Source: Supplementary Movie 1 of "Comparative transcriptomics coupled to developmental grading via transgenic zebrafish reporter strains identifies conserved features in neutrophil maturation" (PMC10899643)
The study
The authors make transgenic reporter zebrafish to tell neutrophils of different maturation stages apart in living animals, and compare their behaviour and gene expression.

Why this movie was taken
To watch myeloid cells at a needle-inflicted wound in triple transgenic larvae at 3 days post fertilization. lysC:CFP labels neutrophils, mpeg1:mCherry labels macrophages (it can be weak in some neutrophils), and mmp9:Citrine-CAAX is a membrane-directed reporter of mmp9 expression, also reported in tail fin epithelium. Neutrophils can be Citrine-positive or Citrine-negative. The frames show yellow, red and magenta; the text supplied does not give the colour key. Yellow is probably Citrine and red probably mCherry, leaving magenta for CFP, but this is unconfirmed. The exact wound site is not stated for this movie. Single panel; each frame is a maximum projection of a confocal z-stack (3 µm steps, 40x water objective), about every 50 s. Imaging began around 20 min after injury; the printed clock runs from 0 to about 25 min. Scale bar 20 µm.

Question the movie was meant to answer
How do neutrophils with and without mmp9:Citrine, and macrophages, look and behave around a wound?

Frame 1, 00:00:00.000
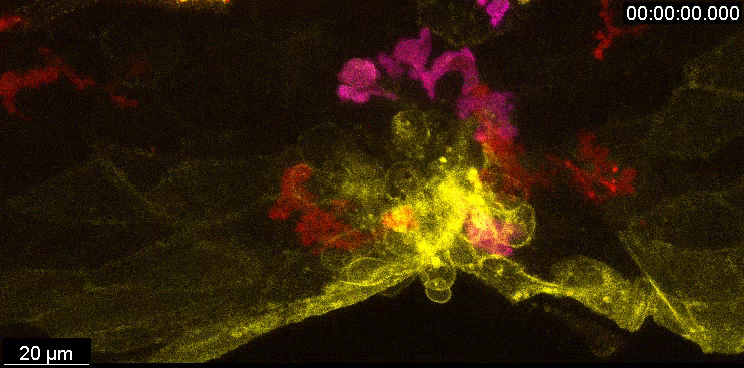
A fin-like epithelial fold has been breached at its margin, and innate immune cells have already gathered there about 20 minutes after injury. In zebrafish generally, damaged epithelium releases hydrogen peroxide, ATP and lipid signals; neutrophils follow these within minutes, while nearby resident macrophages extend toward damage and clear debris. Mmp9 is a matrix-cutting protease that neutrophils store in granules as they mature, so the reporter may separate mature from less mature neutrophils; the movie tests whether the two behave differently here.

The same study's movies of larvae without the macrophage reporter show neutrophils in the CFP and Citrine signals assumed here, so the marker key is well supported. Citrine-CAAX outlines flat epithelial cells on both sides and is brightest where the margin is notched, the likely wound. Rounded cells and a bleb protruding there suggest swollen or dying epithelium, perhaps from contact with hypotonic water. At 20 minutes, much of this signal probably predates the injury, since new reporter takes time to accumulate.

Several CFP neutrophils without obvious Citrine sit just inside the wound, one rounded and others elongated or bent, as crawling cells are. Branched mCherry macrophages flank the site, and mCherry runs from the left-hand one to the edge of the dense Citrine mass. Beside the notch, CFP lies over Citrine rings, which could be a neutrophil stacked on epithelium in the projection.

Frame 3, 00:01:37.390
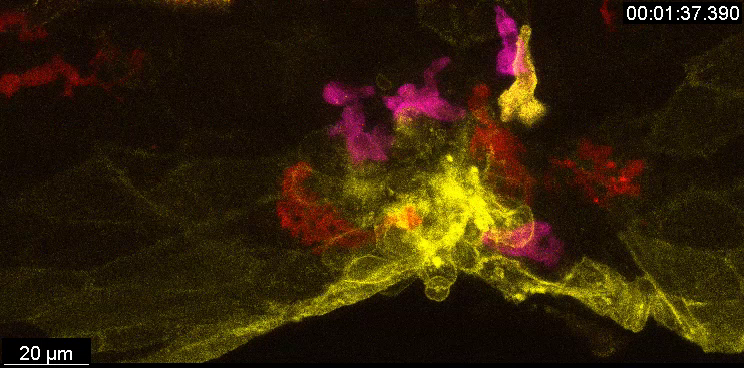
Neutrophils are still being recruited, and both reporter classes now appear to be arriving. A Citrine-positive cell enters from deeper tissue beside a CFP neutrophil without obvious Citrine, and over the last 49 seconds its front advances about 16 µm toward the wound. Its broad, lobed front and narrow rear suggest amoeboid crawling, probably driven by actin at the front and myosin contraction behind. It also carries dim CFP, more than equally Citrine-bright epithelium shows, so it is a neutrophil rather than a macrophage, and its Citrine was probably made before it arrived.

The Citrine-negative neutrophils are just as dynamic: the rounded one gives way to an elongated cell reaching inward, and others bend and regroup around the damaged epithelium, perhaps probing it. The mCherry macrophages flanking the wound ruffle but largely hold position.

Beside the notch, the CFP cell slides outward while the Citrine-ringed structure stays, so that overlap was at least partly stacking.

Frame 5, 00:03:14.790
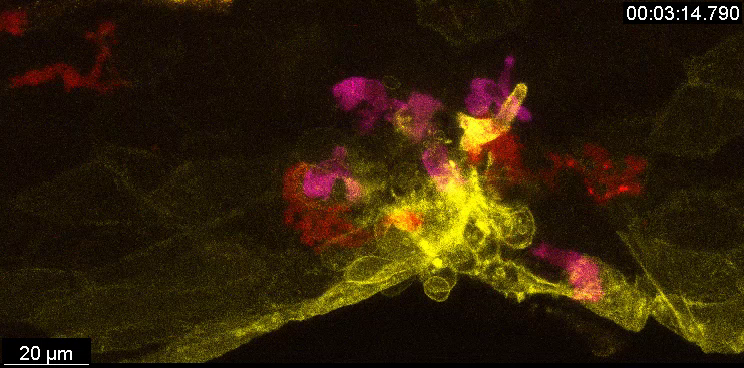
Neutrophils of both reporter classes now press into the wound cluster, showing similar amoeboid crawling. The Citrine-positive neutrophil advances front first, then pulls its long rear forward by roughly 10 µm in the last 49 seconds while its body swings toward the damaged epithelium, as expected if rear myosin contraction alternates with protrusion at the front. Its Citrine-negative companion follows, trailing a thin tail, so mmp9 reporter expression is not required for this approach.

The CFP neutrophils that had bunched together now spread out: one overlaps the flanking macrophage and another reaches the dense Citrine mass, though their contacts make identities uncertain and the projection cannot prove touching. The CFP neutrophil beside the notch instead crawls about 15 µm away along the margin, so arrivals are not simply held at the centre; it may be following local cues or searching.

The dense Citrine mass largely holds its place as neutrophils move around it, favouring damaged epithelium as its main component. Nearby macrophages remain anchored, changing shape only modestly.

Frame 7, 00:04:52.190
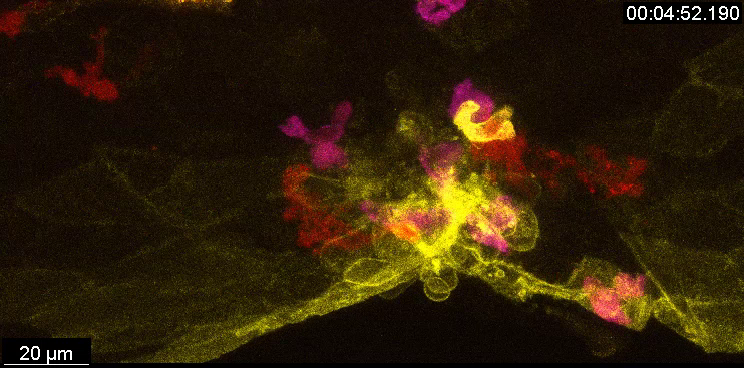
CFP neutrophils without obvious Citrine now push into the damaged epithelium, while the Citrine-positive neutrophil stalls just short of it. One CFP cell leaves the flanking macrophage and crosses about 20 µm into the dense Citrine mass; another appears to pass through that mass to its far side, and a third takes up its former position. The Citrine patch under this third cell stays behind, so that overlap was stacking.

The Citrine-positive neutrophil raises a second arm away from the wound, becomes U-shaped, then curls around its CFP companion. Its polarity has probably been split by competing protrusions, perhaps because it met the companion or the macrophage below. With one such cell, this cannot be tied to mmp9 expression.

Recruitment continues as another CFP neutrophil enters from deeper tissue, yet the cell on the margin keeps moving away. Wound-flanking macrophages stay put, while a distant one retracts a long process.

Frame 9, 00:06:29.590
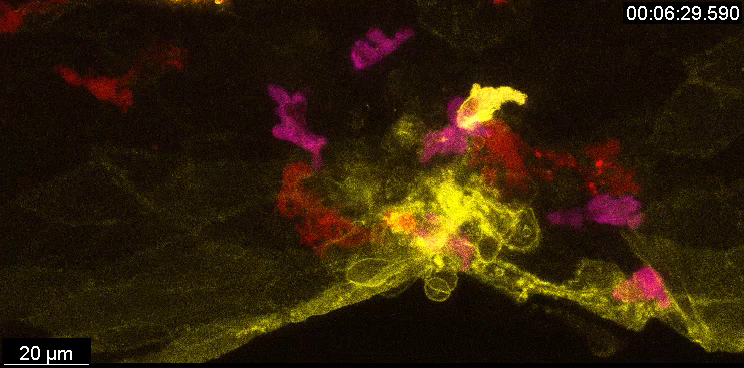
Neutrophils are now leaving the damaged epithelium as well as reaching it, so traffic at the wound runs both ways. The CFP neutrophil on the far side of the dense Citrine mass crawls out into neighbouring tissue, covering roughly 28 µm in 97 seconds and trailing a thin tail back toward the wound. It carries no obvious Citrine once clear and leaves the ringed, swollen cells behind, which supports their being epithelium. Its departure may be local searching; it is too early to call it reverse migration. On the opposite side another CFP neutrophil edges outward by about 7 µm.

The Citrine-positive neutrophil uncurls into a long arch, then gathers its body at the wound-facing end and shortens the outer arm. The two fronts probably still compete, and the cell has hardly advanced past the macrophage. CFP cells overlap beside it, so their identities there are uncertain.

Another CFP neutrophil continues in from deeper tissue as the marginal one drifts about 8 µm farther away. The wound-flanking macrophages remain anchored.

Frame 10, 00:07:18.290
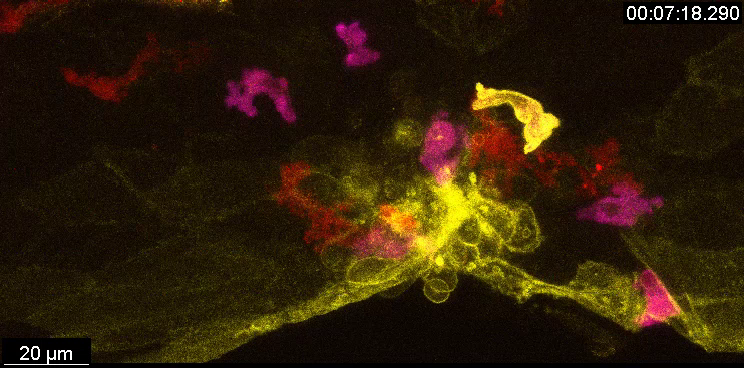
The Citrine-positive neutrophil reverses polarity and moves away from its companions. Its body shifts into the arm that had been shortening and bends around the macrophage, while the wound-facing end withdraws. Competing fronts, probably biased by the macrophage or crowding, may explain this detour, and its new tip does point back toward wound depth.

CFP neutrophils without obvious Citrine continue two-way traffic. One from beside that cell gathers into an elongated body and reaches the dense Citrine mass. CFP signal inside the mass has gone and now lies about 12 µm away beside the left-hand macrophage, probably a neutrophil that crawled through. The earlier departing cell draws in its tail by about 7 µm and advances only about 5 µm, slowing. On the opposite side another neutrophil speeds up, crawling about 11 µm outward into deeper tissue, so leaving the wound is not peculiar to one cell or one place.

The incoming CFP neutrophil turns sideways rather than advancing. The Citrine rings and wound-flanking macrophages largely hold position, though the distant macrophage lengthens a process.

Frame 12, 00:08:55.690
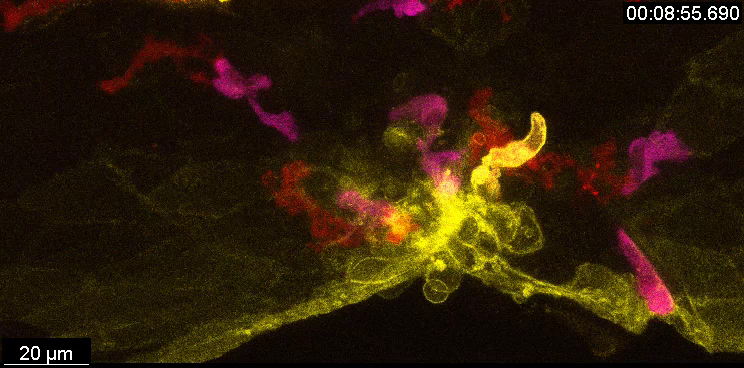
The Citrine-positive neutrophil resolves its detour and turns to the wound. Its arm briefly forks beside the macrophage; the branch nearer the wound wins, and the front advances about 12 µm to the edge of the dense Citrine mass, drawing the body through a narrow waist while a curved rear trails. This supports my guess that it was rounding an obstacle, probably with actin-driven fronts competing until one dominates.

CFP neutrophils without obvious Citrine disperse more than they converge: one retreats into deeper tissue until probably only its edge remains in view, and another moves about 14 µm away beyond the flanking macrophage. The one that had crawled outward on the opposite side pauses, then reaches back woundward through a thin neck, so its exit may be ending. One by the left-hand macrophage goes out, then doubles back, as in local searching. Above the mass, CFP lobes joined by a thin neck could be one stretched cell or two.

The marginal neutrophil, long compact, extends about 10 µm inward; much of it still lies over Citrine epithelium, so its mixed signal may be overlap. The distant macrophage withdraws its rear by about 9 µm as its opposite end brightens, a slow relocation, while wound-flanking macrophages stay anchored.

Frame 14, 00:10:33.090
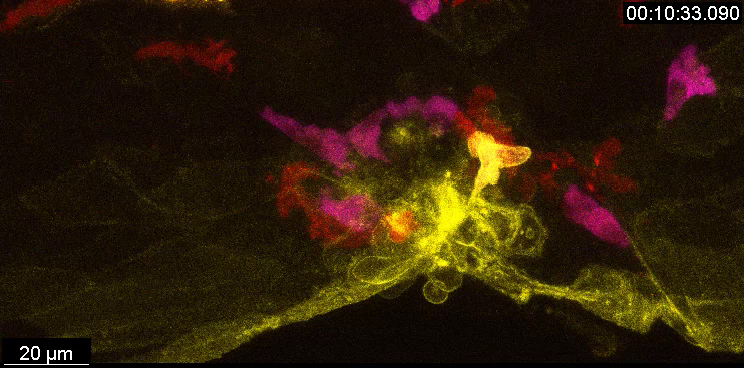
The Citrine-positive neutrophil pushes its front into the dense Citrine mass, then within 49 seconds draws most of its body back, leaving a thin stalk in contact with it and forming two lobes beside the macrophage. Its fronts still compete, and arrival does not guarantee staying.

CFP neutrophils without obvious Citrine exchange places. The one above the mass withdraws its lower lobe into a single body, supporting one stretched cell, then arches around a faint Citrine body. The neutrophil that had crawled about 22 µm outward squeezes its contents through a narrow neck and advances about 18 µm to join it, so it has left the wound's edge and returned in under six minutes; their border is now unclear. Another moves roughly 20 µm farther away.

The marginal neutrophil reorients and crawls about 19 µm inward, toward the right-hand macrophage. Its mixed signal largely fades as it clears the margin, so most of it came from overlapping epithelium, though a trace of its own mCherry is not excluded.

The distant macrophage keeps relocating slowly, while wound-flanking ones remain anchored.

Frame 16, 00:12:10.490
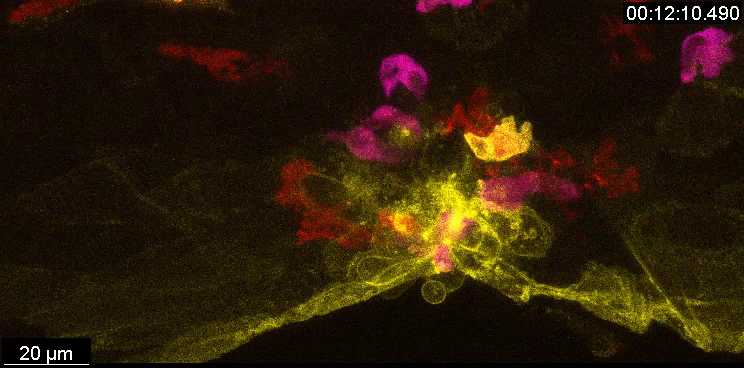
CFP neutrophils without obvious Citrine are drawn back into the damaged epithelium, while the Citrine-positive neutrophil disengages. The former marginal neutrophil completes its U-turn: its front advances about 20 µm past the flanking macrophage to the dense Citrine mass, so leaving was local searching, probably followed by renewed sensing of wound signals. The CFP neutrophil by the left-hand macrophage narrows and sends a thin extension toward the wound; its old site then empties as CFP appears within the mass and at the notch, probably the same cell squeezing through.

The Citrine-positive neutrophil withdraws its stalk and gathers beside the macrophage, with ruffles facing away from the wound and a smoother edge toward it, suggesting another polarity reversal.

Two CFP neutrophils that had merged above the mass separate. One backs off about 8 µm, while the other curls around the faint Citrine body; engulfment is unproven. Wound-flanking macrophages stay anchored as a faint mCherry cell appears in deeper tissue.

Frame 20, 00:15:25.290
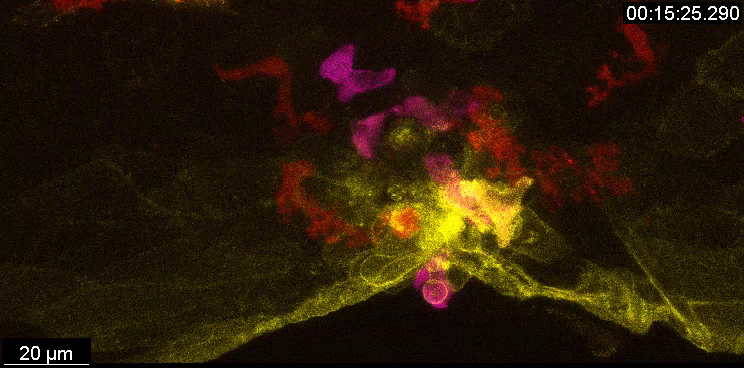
Both neutrophil classes now occupy the damaged epithelium. The Citrine-positive neutrophil bends around the macrophage and moves out along its flank, then turns sharply: in 49 seconds its front sweeps roughly 20 µm into the dense Citrine mass, and its forked tail follows. Its withdrawal was therefore a detour, probably another contest between actin-driven fronts. It now spreads over a CFP neutrophil without obvious Citrine, which pushes out of the mass's inner side.

Another CFP neutrophil squeezes out through the notch and surrounds the Citrine-ringed bleb beyond the margin. It may be probing a dying cell; the projection cannot separate engulfment from overlap.

Above the mass, two CFP neutrophils rejoin by a thin bridge, then part. One turns away; CFP signal from the other arches past the faint Citrine body, leaving it exposed, which argues against engulfment. A further CFP neutrophil leaves view.

The distant macrophage now sends a process about 15 µm woundward and draws its rear forward, suggesting slower recruitment, while wound-flanking macrophages remain anchored.

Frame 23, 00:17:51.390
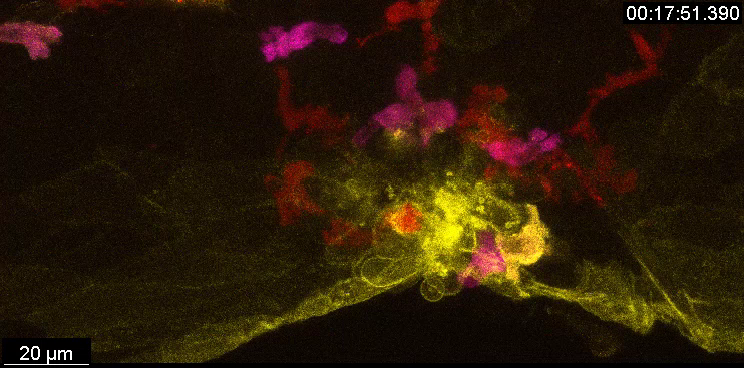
Neutrophils clear out of the wound centre and regroup at its margin. The Citrine-positive neutrophil first rounds up, then stretches down the flank of the dense Citrine mass and curls against the margin about 10 µm away, so it is still searching within the wound. The CFP neutrophil around the bleb sends a lobe sideways, then pulls its body about 14 µm along the margin to meet it. The bleb's ring stays behind, intact and emptied of CFP, which favours probing over engulfment.

CFP also leaves the mass's inner side: a neutrophil arches out, trailing a thin tail, and CFP cells regroup above or cross the flanking macrophage, though their merging hides identities. The mass they uncover, full of small rings and specks, stays put, as expected of damaged epithelium.

Another neutrophil enters from deeper tissue, its CFP mixed with weak Citrine, as one departs farther. Macrophages also respond, more slowly: two distant ones extend processes roughly 5 and 10 µm woundward and a third withdraws its outward arm, probably polarising toward wound cues. The left-hand macrophage holds its body in place, but the mCherry linking it to the mass thins and breaks.

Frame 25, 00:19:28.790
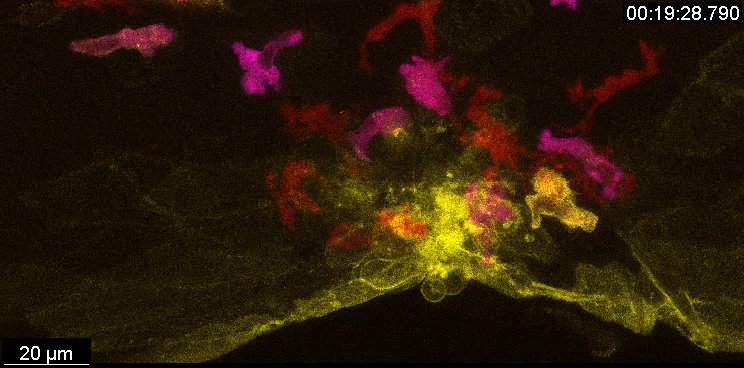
The two reporter classes part ways: the strongly Citrine-positive neutrophil leaves the damaged epithelium as a CFP neutrophil without obvious Citrine pushes back in. The Citrine-positive cell stretches along the flank of the dense mass, then pulls clear by roughly 10 µm, trailing a thin tail. Its outlined, strong Citrine travels with it, so this signal belongs to the cell. The CFP neutrophil at the notch drives its body about 12 µm inward while a narrow tail lingers at the margin, probably squeezed forward by rear contraction. Each cell has now come and gone, so visits are brief in both.

The neutrophil entering from deeper tissue moves its front about 26 µm in 97 seconds. In open tissue, clear of epithelium and macrophages, Citrine outlines its edge and is several times stronger relative to CFP than in its neighbours. It is therefore a second, weaker Citrine-positive neutrophil, which suggests graded mmp9 reporter levels rather than two sharp classes. Above the mass, one CFP neutrophil turns away and the other stays curled around the faint Citrine body.

The macrophage that was withdrawing its outward arm finishes retracting it, while the flanking macrophages stay anchored.

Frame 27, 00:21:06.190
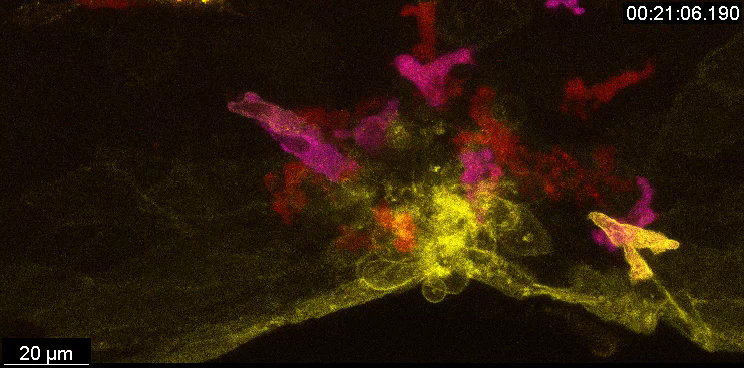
Neutrophils of both classes keep circulating: a new pair converges on the wound while others leave it. The strongly Citrine-positive neutrophil crawls roughly 20 µm farther from the dense mass, then slows and splits into three arms, one still pointing woundward, so its polarity is probably contested again. A CFP neutrophil leaves the flanking macrophage and slides across it, ending with CFP lobes on either side, which the projection cannot distinguish from contact.

On the opposite side, the CFP neutrophil that had turned away doubles back, and the weakly Citrine-positive newcomer catches up behind it; their fronts travel about 30 and 40 µm in 97 seconds. The newcomer keeps its Citrine outline beside a companion that has none, yet both converge at similar speed, so this Citrine level does not visibly change the approach. The pair may share an attractant gradient.

The CFP neutrophil in the mass continues through its inner side, trailing a thin tail, while another uncurls and leaves the faint Citrine body behind, further weakening engulfment. Distant macrophages retract side processes; wound-flanking ones stay anchored.

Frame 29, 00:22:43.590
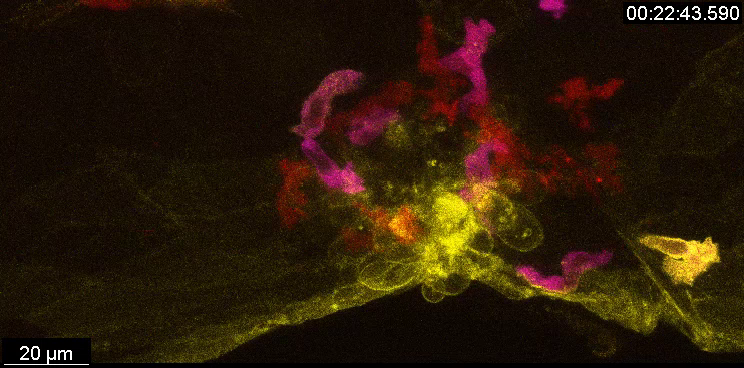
Neutrophils of both classes resolve competing fronts, and overlapping cells separate in opposite directions. The three-armed Citrine-positive neutrophil withdraws its lower arm and leads with a broad, ruffled front away from the wound, drawing its narrow rear about 12 µm after it. Its outward front has won for now, probably by concentrating actin assembly there while rear myosin retracts the rest. The CFP lobes on either side of it come together as one curved neutrophil, which slips past and crawls about 20 µm along the margin toward the notch, leaving its Citrine behind; it was passing under or over.

On the opposite side, the weakly Citrine-positive newcomer bends away from its CFP companion, arching around the macrophage region, while the companion keeps its wound-facing position. A shared gradient therefore does not lock cells onto one path.

Another CFP neutrophil stretches between macrophages. Macrophages are now arriving too: the one that has crossed from deep tissue shifts about 15 µm along the wound's inner edge toward a second that descends from deeper tissue. A third retracts its outward arm by roughly 7 µm and sends a process woundward, while wound-flanking macrophages stay anchored.

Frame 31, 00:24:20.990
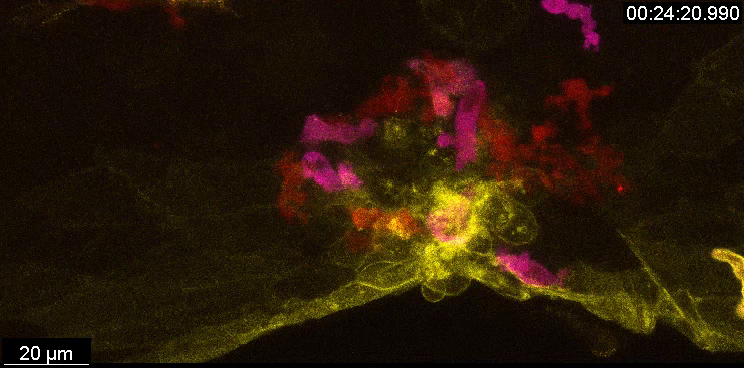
Neutrophil traffic still runs both ways: the strongly Citrine-positive neutrophil departs as CFP neutrophils without obvious Citrine re-enter the damaged epithelium. Its outward front stays dominant, so the cell stretches and draws its rear about 17 µm farther from the wound, faster in the second half, until most of it is out of view. With one strongly Citrine-positive cell followed, this exit cannot be called a class trait.

The CFP neutrophil on the mass's inner side turns back and rounds up within the dense Citrine, while the one between macrophages advances about 13 µm woundward and draws in its rear. The marginal neutrophil gathers toward the notch. Another pulls away from the faint Citrine body, leaving it intact, further evidence against engulfment.

The weakly Citrine-positive newcomer continues around the wound and crosses a macrophage, while its companion stays put. Two recruited macrophages draw together into an arc along the wound's inner edge, and a third's process now overlaps a flanking macrophage, so slow macrophage recruitment is reaching the wound; wound-flanking macrophages stay anchored.

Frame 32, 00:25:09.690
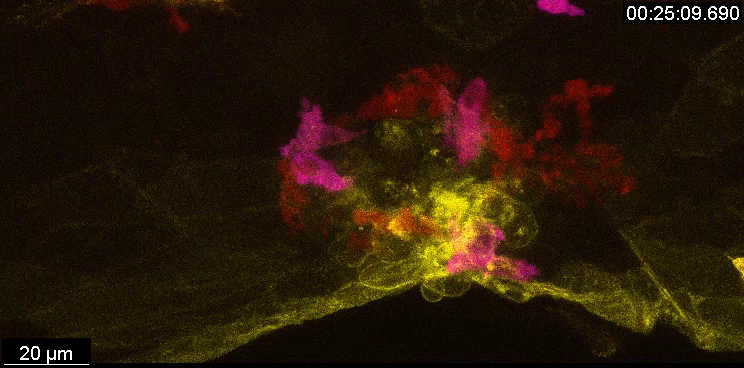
CFP neutrophils without obvious Citrine regroup at the wound, while the strongly Citrine-positive neutrophil has all but left view. The rounded cell in the dense Citrine mass elongates and moves about 8 µm toward the notch, as the marginal neutrophil draws its rear inward by roughly 7 µm. They meet near the margin, probably sharing damage cues, though the projection cannot prove contact.

The newcomer crossing the upper macrophage uncovers it, and CFP now lies beside the neighbouring neutrophil, closer to the wound, probably the same cell sliding down. Macrophage overlap deepened its mixed signal while it crossed, but the weak Citrine outline it carried through open tissue was its own, so the weaker Citrine-positive neutrophil probably stays as the stronger one leaves.

On the opposite side, one neutrophil broadens away from the wound, trailing a tapered tail, while the one below straightens woundward: neighbours still polarise in opposite directions. Another neutrophil in deeper tissue draws in its tail as it leaves. The two recruited macrophages form an arc along the wound's inner edge. Wound-flanking macrophages stay anchored; the mCherry beside the mass seems to reach about 5 µm toward it, or was simply uncovered.

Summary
Damaged fin-like epithelium probably releases cues that recruit fast, searching neutrophils and slower macrophages. At 0 min, about 20 minutes after injury, CFP neutrophils without obvious Citrine and mCherry macrophages already surrounded a swollen, Citrine-rich epithelial mass. A strongly Citrine-positive neutrophil, also dimly CFP-positive, entered by 0:48, and a weakly Citrine-positive one by 17:51. Both classes crawled by extending fronts and drawing in tails, probably through actin protrusion and rear myosin contraction.

Traffic soon ran both ways. One CFP neutrophil left by 6:29; a second went about 22 µm out and was back by 10:33; a third, after moving away along the margin, returned to the mass by 12:10. The strongly Citrine-positive cell stalled and split its front beside a macrophage, reached the mass at about 9:44, withdrew, re-entered by 15:25, left at 19:28 and had almost gone by 25:09. CFP neutrophils still occupied the wound then. Wound-flanking macrophages stayed anchored, while one distant macrophage travelled about 66 µm to the wound's inner edge by 18:40 and joined a second there by 23:32. The swollen epithelium persisted, with no visible closure.

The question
Partly. Citrine-positive and Citrine-negative neutrophils look alike in motion: both are compact and amoeboid, change polarity and crawl to and around the wound; the strongly positive cell and several negative ones also enter the mass and leave (1:37, 6:29, 12:10, 15:25, 19:28). Membrane Citrine distinguishes one bright and one weak cell, but no behaviour separates the classes; the weak cell and a Citrine-negative companion converged side by side, their fronts moving about 17–24 µm per minute (21:06). Macrophages are branched and slower, mostly anchored beside the wound, with the best-followed one averaging 3–4 µm per minute (0:00, 12:10, 25:09).

The movie cannot show whether the classes differ in speed, recruitment or residence, because only two Citrine-positive neutrophils were followed, one of them weak. Citrine fades by nearly half in bright and faint epithelium alike, as bleaching would do, so no change in mmp9 expression can be read. Projection overlap also limits identities, and no uninjured comparison is shown. The marker key is supported by the study's movies of larvae without the macrophage reporter.

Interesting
A compact mCherry–Citrine overlap persists beside the dense mass from 0:00 to 25:09, growing from about 8 to 16 µm long. Its mCherry is continuous with the left-hand macrophage until about 15 min, and its Citrine is generally no stronger than that around it, which favours a macrophage process or cell stacked on epithelium over a macrophage expressing mmp9. Epithelial debris inside a macrophage remains possible. Single z-slices, and photoconverting epithelial membrane before wounding, would help separate these.

The strongly Citrine-positive neutrophil repeatedly splits or reverses its front beside a macrophage (4:52–12:10). The macrophage may act as an obstacle or a signalling partner. I am confident of the reversals, but not of the cause. Macrophage ablation with neutrophil tracking and an actin reporter would test it.

Neutrophils circle, leave and re-enter within 45 minutes of injury, and two make clear out-and-back trips (4:52–10:33 and 1:37–12:10). In zebrafish wounds, Cxcr1 promotes clustering but is quickly desensitised, while Cxcr2 sustains two-way motility (PMC6856356), so receptor state may drive these loops; patchy cues could also do so. The local searching is well supported; the mechanism is a guess. Hydrogen peroxide imaging and blocking Cxcr1, Cxcr2 or leukotriene signalling while tracking many cells of both classes would test this.

